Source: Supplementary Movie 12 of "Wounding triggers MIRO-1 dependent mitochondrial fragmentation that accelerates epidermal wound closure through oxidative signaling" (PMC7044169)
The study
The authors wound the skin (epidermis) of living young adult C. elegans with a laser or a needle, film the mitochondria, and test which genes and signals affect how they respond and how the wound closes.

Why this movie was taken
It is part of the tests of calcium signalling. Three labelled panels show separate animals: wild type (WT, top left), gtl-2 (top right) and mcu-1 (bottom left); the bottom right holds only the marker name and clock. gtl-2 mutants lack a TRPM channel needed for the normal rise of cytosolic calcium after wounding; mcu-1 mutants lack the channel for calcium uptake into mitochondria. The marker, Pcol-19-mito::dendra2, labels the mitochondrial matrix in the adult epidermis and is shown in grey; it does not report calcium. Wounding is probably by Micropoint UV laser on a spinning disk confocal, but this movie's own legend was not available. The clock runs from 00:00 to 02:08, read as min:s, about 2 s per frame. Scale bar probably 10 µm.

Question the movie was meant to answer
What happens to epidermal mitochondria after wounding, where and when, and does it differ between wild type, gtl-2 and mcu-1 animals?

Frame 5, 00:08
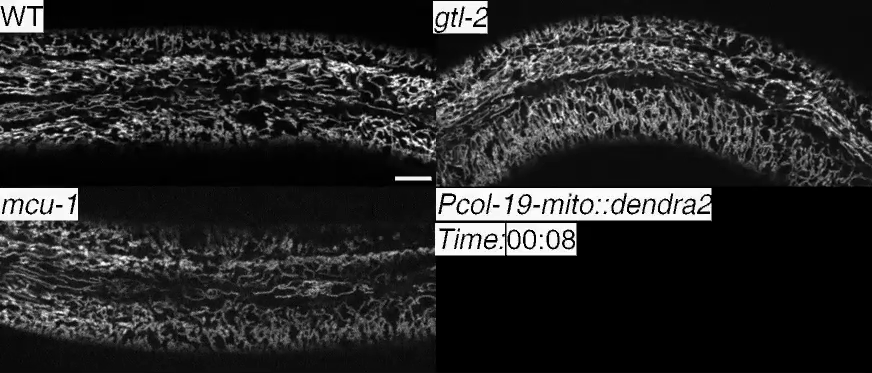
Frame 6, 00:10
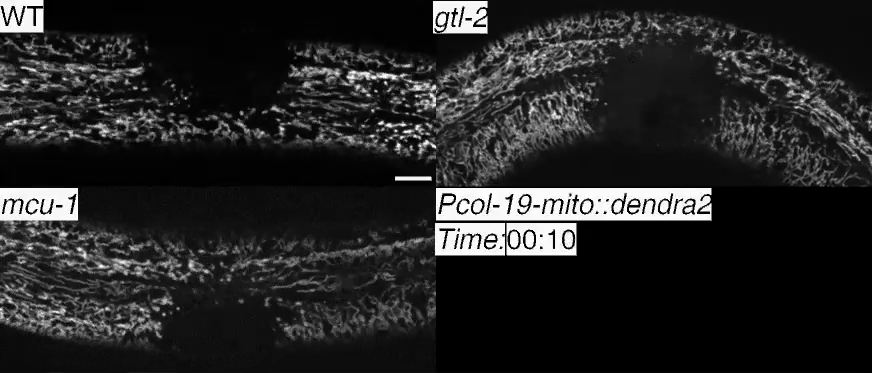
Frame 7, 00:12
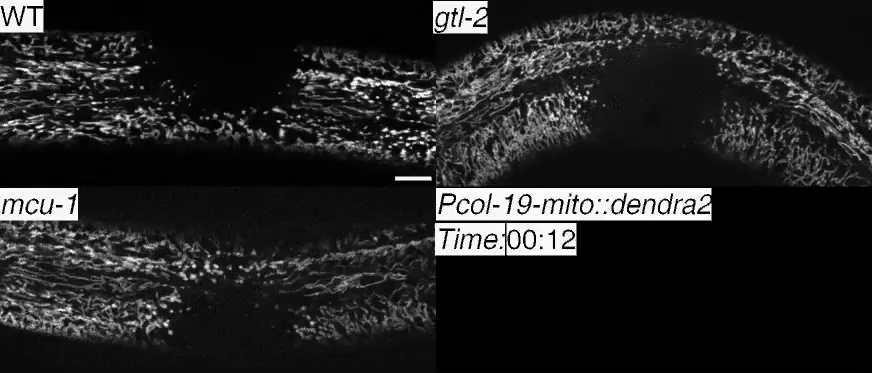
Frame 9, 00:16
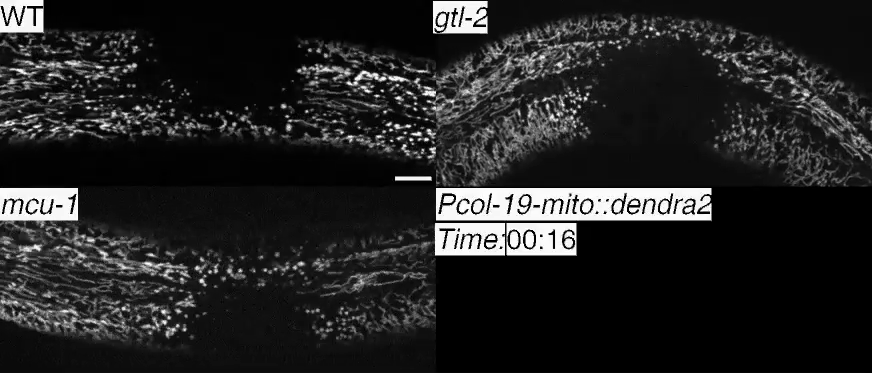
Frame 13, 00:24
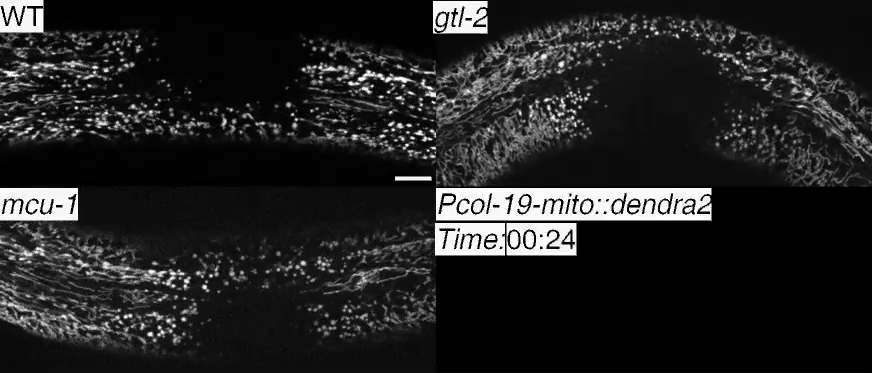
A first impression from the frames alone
A small darker spot inside a faint haze suggests the puncture is far smaller than the mitochondria-free zone. Seen: at 00:10 and 00:12 the dark zone (about 34 um wide) is not uniform. A rounded spot roughly 4-5 um across, near its centre, is darker than the faint even haze around it. The contrast fades by about 00:14-00:16 and the zone becomes uniformly dark. The notes treat the zone as one hole. Inference: the spot may be the actual laser puncture or most bleached point, and the haze may be matrix Dendra2 freed from burst mitochondria into the cytoplasm, then diluted, lost through the puncture or bleached. If so, mitochondria lyse or lose matrix over a radius several times that of the membrane breach, probably by shock, cavitation or ion influx. Alternatives are out-of-focus light and video compression.

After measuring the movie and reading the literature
Laser wound zone glows briefly around dark spot
In three of eight measured worms, the first image after a laser skin wound shows a glow brighter than the earlier gaps between mitochondria, probably their own spilled fluorescent protein, around a small dark spot that fades or refills within seconds.

Wounding worm skin with a laser leaves an area with no visible mitochondria, which the paper marks as the wound site. In the gtl-2 animal this area briefly glows around a darker spot. Both are real: in three post-wound frames a round spot sits at background while its surroundings are about 4-12 grey levels brighter. From frame 9 the texture is compression.

What does not support the reading comes first. In gtl-2 the glow is no brighter than the gaps between mitochondria were before wounding. Nor does it exceed those gaps in WT, mcu-1, Movie 10 or Movie 11 EF-hand. The spot is clear in 4 of 11 distinct recordings. Movie 2 cannot be counted: it is the same recording as the WT panel.

In 3 of 8 measured recordings, both Movie 13 animals and Movie 9, the gaps do brighten, more near the wound than far, and 49-85% of local signal remains in the first frame. Bleaching or vaporisation cannot do this, and sharp neighbouring structures argue against defocus. I infer spilled matrix protein. In the one animal with tubulin, the first post-wound tubulin image is near normal a few micrometres from the centre, so the zone is not a hole; its timing is uncertain by up to one frame because one tubulin image is duplicated.

The spot is about 3-7 um across. In Movie 9 a lasting tubulin mark forms at the same place, so there it marks the wound centre. In both Movie 13 animals it fills within 2-4 s while haze remains. A short-lived void, possibly a leftover gas bubble, fits best; a quickly plugged puncture is the main rival. In gtl-2 filling cannot be separated from the surround fading. The claim that the membrane breach is far smaller than the zone is untested: there is no membrane marker, and in fly pupae membrane damage was the largest zone.

The paper says the local network is destroyed within seconds and measures fragmentation distance. The passages and figures opened, including Supp Fig. 5f and the two-colour stills that start at 30 s, do not describe haze or spot. The nearest known result is nuclear protein spilling around pulsed-laser wounds in flies. What is left is a new organelle and tissue, in three animals. Its practical use is a caution: the dark zone should not be read as wound size. Membrane and outer-membrane markers, free cytosolic fluorophore and needle wounds would test it.

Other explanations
1. Open puncture, quickly plugged (about 30%). For: position, darkness, lasting tubulin mark. Against: filled within 2-4 s in Movie 13. The 4-5 um membrane breach proposed by the first reader is untested.
2. Most bleached point (about 10%). For: central; refilling by diffusion fits. Against: sharp round edge and a level below the remaining out-of-focus light.
3. Haze is defocus or movement (about 10% in the 3 positive animals, about 20% in gtl-2, where haze equals the old gaps). Against: sharp neighbours; mitochondria do not return in the zone.
4. Laser autofluorescence (about 5%). 405 nm scars in worm skin glow (PMC7043892), but this glow is broad, weakest at the centre, fades in seconds and occurs with mito::crimson as well as Dendra2.
5. Destruction or bleaching with only residual signal (about 25% for the 5 recordings without brightened gaps). It cannot explain brightened gaps in the other 3.
6. Compression: under 5% for frames 6-8, likely from frame 9.

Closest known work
Nearest, PMC8476025 (opened), zones of damage around pulsed-laser wounds in fly pupal epithelium: nuclear mCherry spills into the cytosol around a smaller ruptured centre, and a cavitation bubble tears membranes. Same: organelle contents freed around a small laser focus. Differs: nuclei, separate cells, bubble lasting microseconds; there plasma-membrane damage was the LARGEST zone, against the first reader's small-breach claim. Left as new: mitochondrial matrix marker, worm syncytium, and a spot lasting seconds.
PMC7043892 (opened in part): 405 nm worm skin wounds, autofluorescent scar, membrane and microtubule rearrangement; no matrix spill in the passages read.
PMC9643501 (opening only): long-lasting gas bubbles near a femtosecond focus, stabilised by proteins; makes a seconds-long bubble plausible.
PMC13655164, PMC13762749 (openings only): worm membrane injury, mitochondrial calcium and ESCRT repair.
Eight searches found no report of matrix spill in worm skin wounds; full texts were not screened.

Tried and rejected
Noise or compression: rejected for frames 6-8, accepted from frame 9. Spot in WT and mcu-1: not found. Brightened gaps in WT, mcu-1, EF-hand and Movie 10: tested, not found; in gtl-2: no rise. Movie 2 as an independent replicate: rejected, same recording as the WT panel although the two legends name different mitochondrial markers. Tubulin image of Movie 9 frame 4 to size the hole: rejected, an exact duplicate of frame 3. Clean spot in Movie 10: not found. The zone-wide blob maximum falls on bright edge mitochondria, so only the value at the spot is used. Needle wounds: no movie of the first seconds was opened.

